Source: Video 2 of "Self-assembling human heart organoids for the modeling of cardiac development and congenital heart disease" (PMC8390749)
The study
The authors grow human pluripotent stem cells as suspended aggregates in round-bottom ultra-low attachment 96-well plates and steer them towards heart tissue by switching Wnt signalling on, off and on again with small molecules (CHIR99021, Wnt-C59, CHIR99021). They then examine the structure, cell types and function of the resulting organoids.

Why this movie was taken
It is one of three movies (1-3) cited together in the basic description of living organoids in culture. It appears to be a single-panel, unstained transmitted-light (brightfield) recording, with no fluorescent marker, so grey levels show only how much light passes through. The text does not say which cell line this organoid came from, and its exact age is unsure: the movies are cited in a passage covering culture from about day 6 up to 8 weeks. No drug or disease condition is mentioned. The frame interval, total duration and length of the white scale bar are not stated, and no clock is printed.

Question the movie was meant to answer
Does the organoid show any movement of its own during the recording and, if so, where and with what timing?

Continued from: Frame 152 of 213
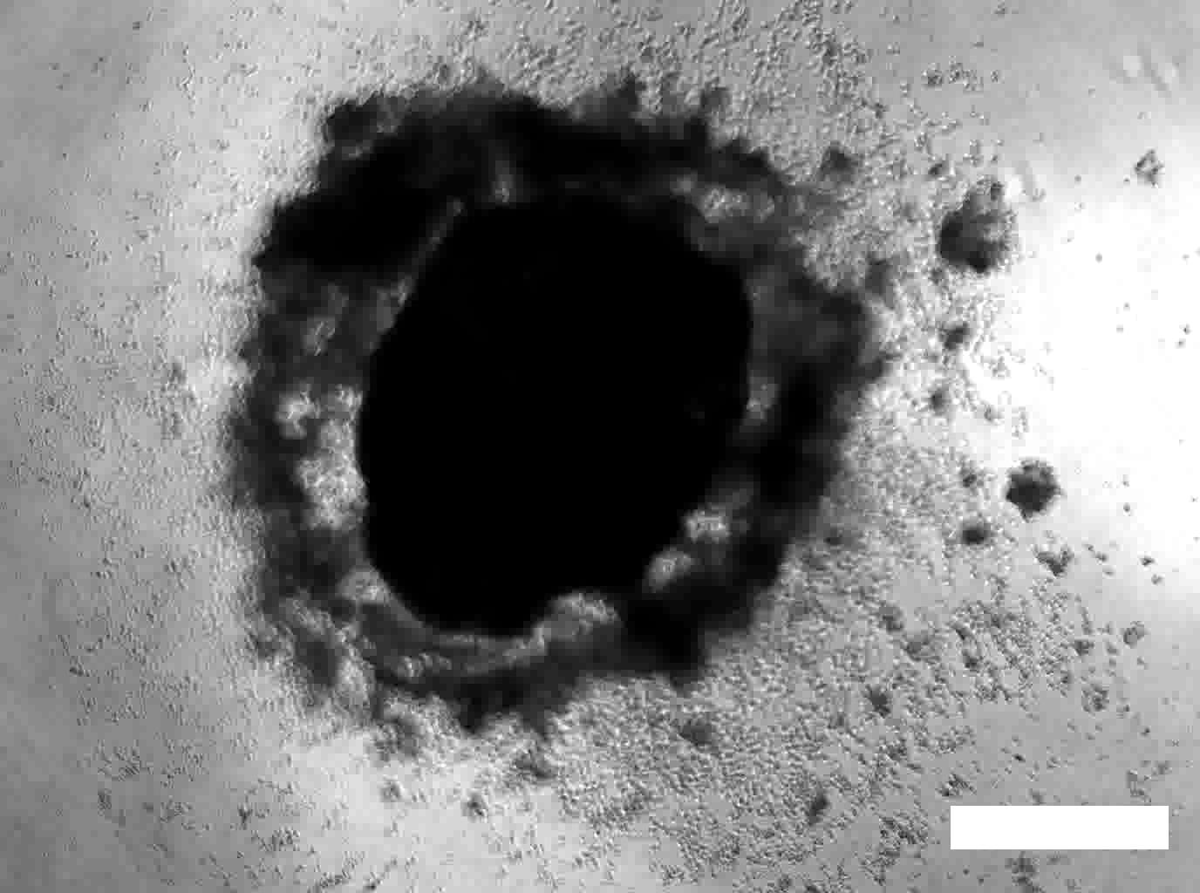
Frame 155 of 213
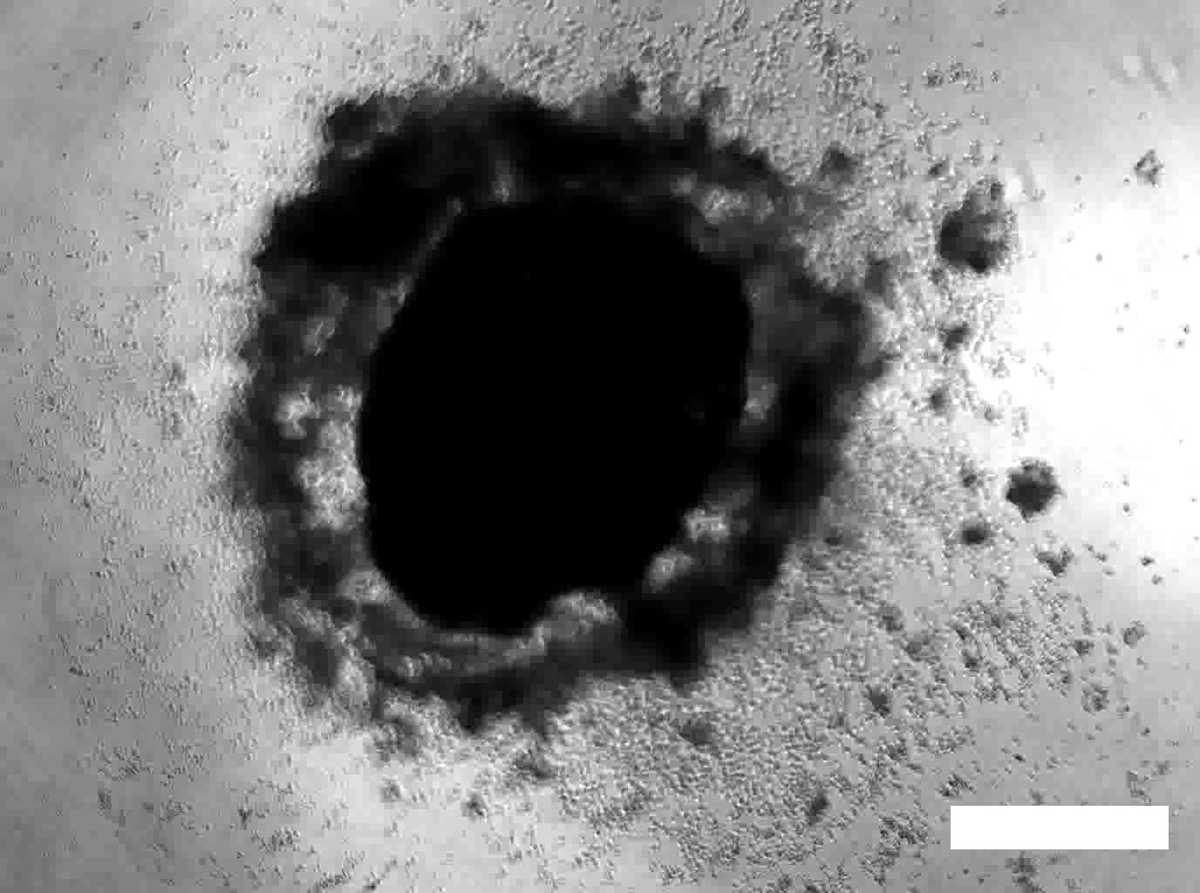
The organoid is just starting its next contraction at frame 155. The tissue holds its resting outline from frame 152 through frame 154. At frame 155 the part of the cluster-facing flank nearer the indentation draws slightly inward, and so does the border beside the indentation, while the shoulder has barely moved. The end under the thickest collar moves very slightly outward, as if pushed while the other borders pull in. The shift is small but larger than the variation at rest, and it appears where the earlier beats began.

The timing, about 18 to 19 frames after the previous onset, is what the rhythm predicts. The absence of gradual inward creep before this frame fits muscle that stays slack until an abrupt trigger, rather than building tension slowly. Pacemaker-like cells have probably just reached threshold, with calcium beginning to rise in the first muscle to shorten, although brightfield shows neither. Tissue that has not yet contracted would be expected to yield and bulge, which fits the outward movement under the collar.

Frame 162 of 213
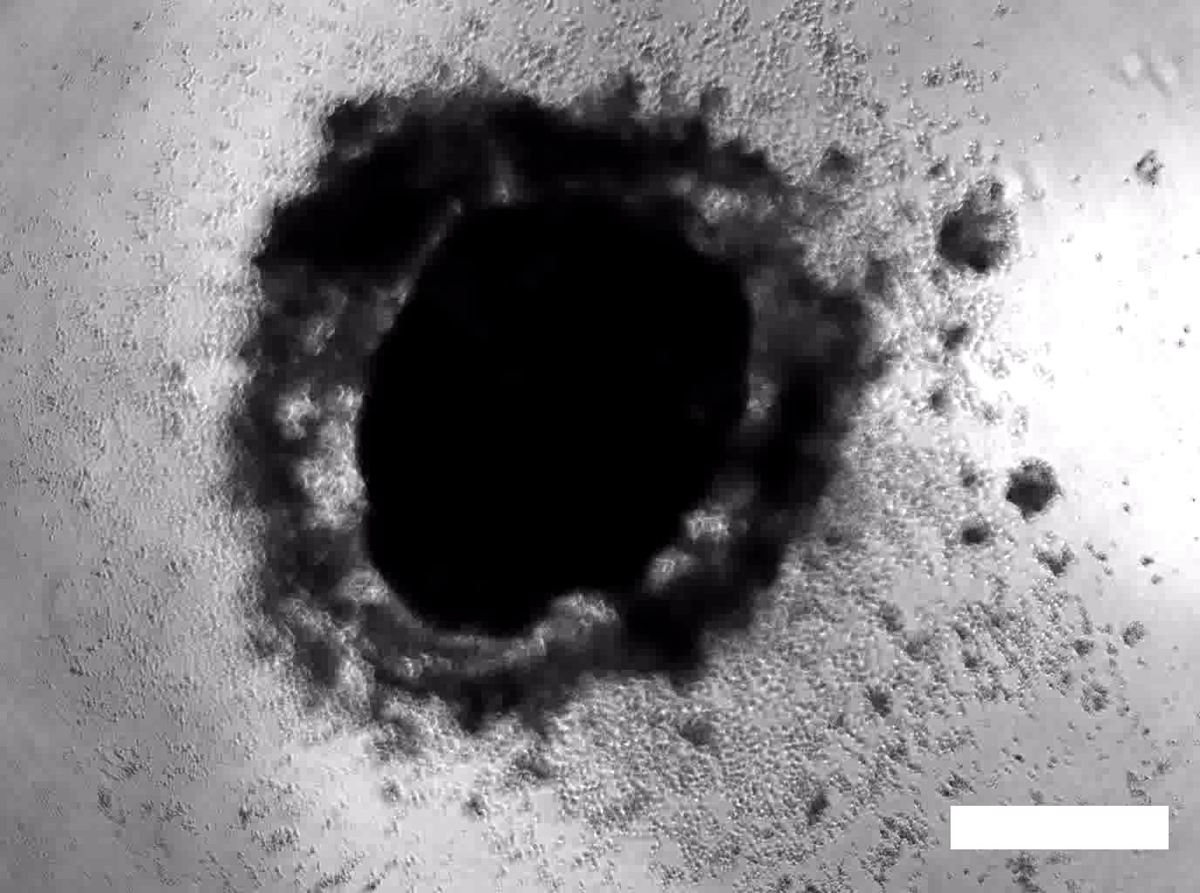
The organoid has completed another beat, on time. From the start seen at frame 155 both flanks are drawn in at frame 156. The opposite flank is back by frame 157, while the shoulder of the cluster-facing flank stays in at frames 156 and 157, with a wider lighter gap, and is mostly back out by frame 159. The end under the thickest collar pulls in and returns with it, and the border between indentation and cluster-facing flank bulges outward at frame 156. By frame 162 every border is close to rest, and the loose cells have not moved.

Shortening began 18 to 19 frames after the previous beat, so the interval holds. A pacemaker-like group firing at a nearly constant interval would produce this, with gap-junction coupling recruiting the same muscle each time. The full return suggests that cardiomyocytes again cleared enough calcium for cross-bridges to detach. The pull is small, and the opaque interior still hides where excitation starts.

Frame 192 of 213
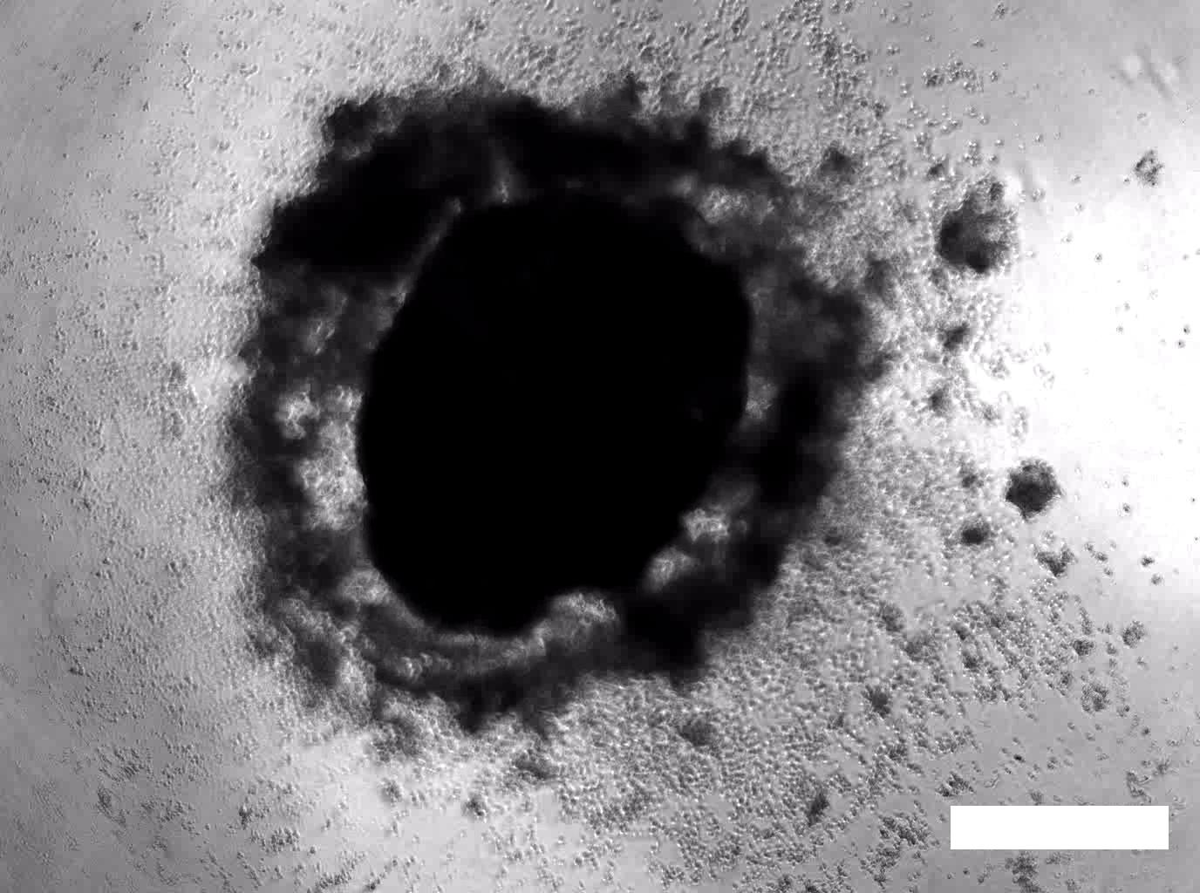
The organoid keeps its rhythm and returns to the same resting form, so beating is neither running down nor reshaping the tissue. One beat starts at frame 173 at the part of the cluster-facing flank nearer the indentation and beside the indentation. The opposite flank is fully in at frame 174 and the shoulder at frame 175. The shoulder is mostly back out by frame 178, and the tissue then rests until frame 191. The onset falls about 18 frames after the previous beat. The oval outline, indentation, collar and loose cells match those at frame 162.

A constant interval and full recovery suggest that the pacemaker-like cells reach threshold at a stable pace and that the cardiomyocytes clear calcium completely enough to avoid lasting tension. The pull remains small, perhaps because non-contracting cells and matrix absorb part of the force, though weakly contractile immature muscle would look the same. At frame 192 the next beat is just beginning, with a slight inward shift of the same leading border while the shoulder is still at rest.

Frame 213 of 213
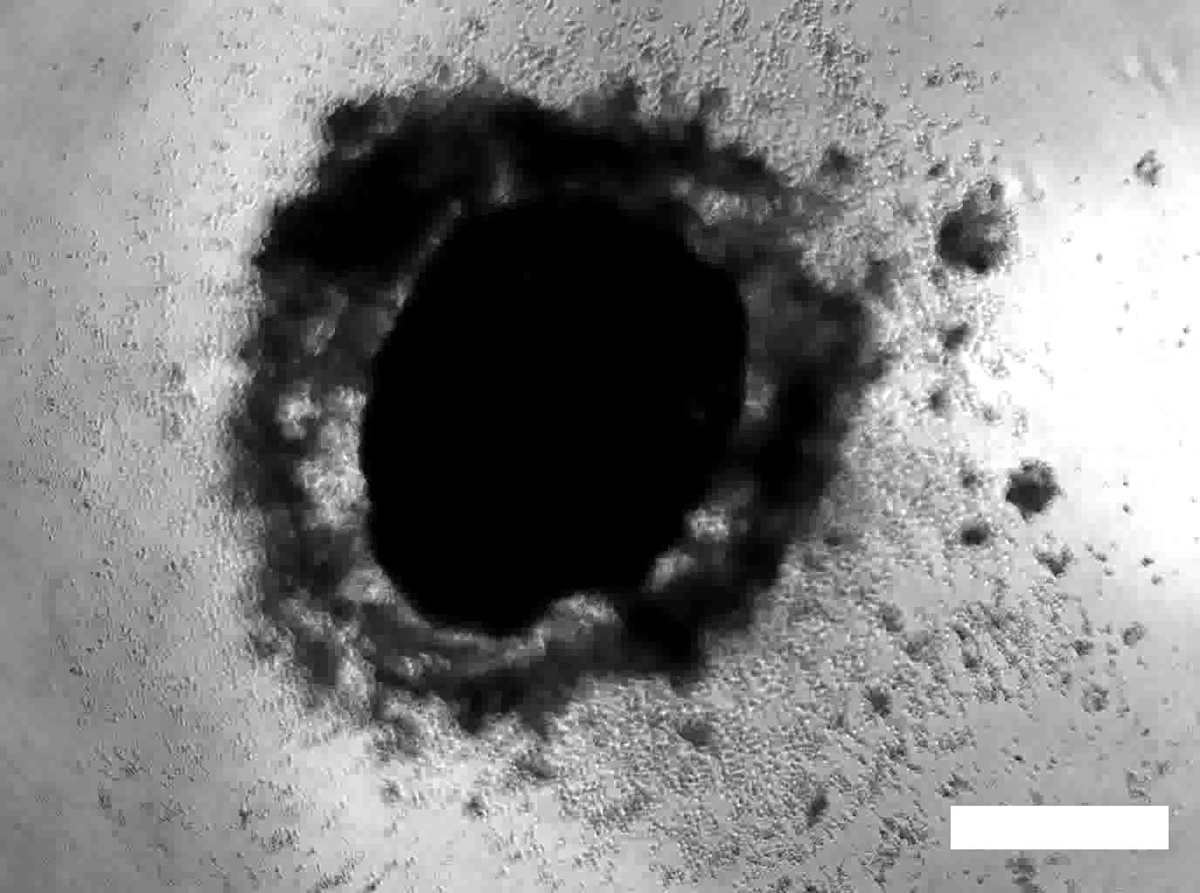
The organoid completes another beat and is contracting again as the movie ends. In the first, both flanks are well in at frame 193; the opposite flank is back by frame 195, while the shoulder of the cluster-facing flank is at its peak at frames 194 to 195 and mostly out by frame 198. The tissue then rests until about frame 211. At frame 213 both flanks are drawn in and the border between indentation and cluster-facing flank bulges outward, but the end under the thickest collar has barely begun to follow, so the movie stops partway through the stroke. Loose cells stay nearly still, so the changes in image tone do not explain this.

These last two beats lie about 19 to 20 frames apart, slightly longer than the 18 to 19 of most earlier ones. The organoid therefore moves by itself, rhythmically and on both flanks. Stable pacemaker-like cells probably trigger calcium release in the same coupled cardiomyocytes each time, with full relaxation between beats. The opaque interior hides where excitation starts and how much muscle takes part. Without a frame interval the rhythm has no rate in beats per minute.

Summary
The human heart organoid beat by itself. Twelve contractions peak near frames 9, 28, 46, 64, 82, 101, 119, 138, 156, 175, 194 and 213, the last cut off by the movie's end. The mean interval is about 18.5 frames. Each inward stroke is mostly over within one to two frames and most of the return within about four, with a slight tail, and the tissue rests for most of each cycle at the same outline. The pull at each flank is only about one per cent of the body's width, but it far exceeds the variation at rest.

Every beat has the same order. The border beside the indentation and the part of the cluster-facing flank nearer the indentation move first, and the opposite flank joins within about half a frame. The shoulder and then the end under the thickest collar follow one to two frames after the first movement, and relax later than the opposite flank. The border between indentation and cluster-facing flank bulges outward meanwhile.

Pacemaker-like cardiomyocytes probably depolarise to threshold. Gap junctions would spread the excitation, calcium release makes sarcomeres shorten, and calcium removal lets matrix and tissue recoil. None of these steps is visible in brightfield.

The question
The movie answers this partly. It clearly shows that the organoid moves on its own and when: twelve regular pulls, about 18 to 19 frames apart until the last two slightly longer intervals, while loose cells show no movement in step with the beats, which argues against drift or flow. Frames 6 and 152 show rest; frames 98–105, 117–123 and 190–199 show individual beats best, and frame 213 shows a contraction under way.

Where is answered only for the border. Both flanks and the collar-side end draw inward and one stretch bulges outward, but the opaque interior hides the site of excitation and the amount of muscle shortening. The rate in beats per minute is unknown without a frame interval.

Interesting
The order of movement around the border repeats in all twelve beats, as far as the cut-off last one can show. It could mean excitation spreading from the indentation side toward the collar, or one contractile region deforming a body whose collar side is stiffer or more loaded. I am fairly sure of the order, unsure of the cause. Calcium or voltage imaging with light-sheet microscopy, with and without a gap-junction blocker, would separate them.

The last two intervals are about 19.2 and 19.4 frames, against 18.0 to 18.7 for the nine before. Most of the border agrees, so I am moderately confident of the lengthening, but two intervals do not make a trend. Cooling on the stage could explain it, since human stem-cell cardiomyocytes beat more slowly when cooler (PMC10098744); ordinary beat-to-beat variation could too. A longer, faster, temperature-controlled recording would test it, with an HCN blocker such as ivabradine probing the role of the pacemaker current.

The outer collar on the cluster-facing side shifts slightly toward the organoid in every beat, by roughly a tenth of the shoulder's movement, while the outer collar on the opposite side and near the indentation hardly moves. It is probably tugged passively through its attachment and may add load or elastic recoil; confidence is moderate. Removing the collar and remeasuring amplitude and relaxation would test this, while calcium imaging would show whether collar cells are themselves active.

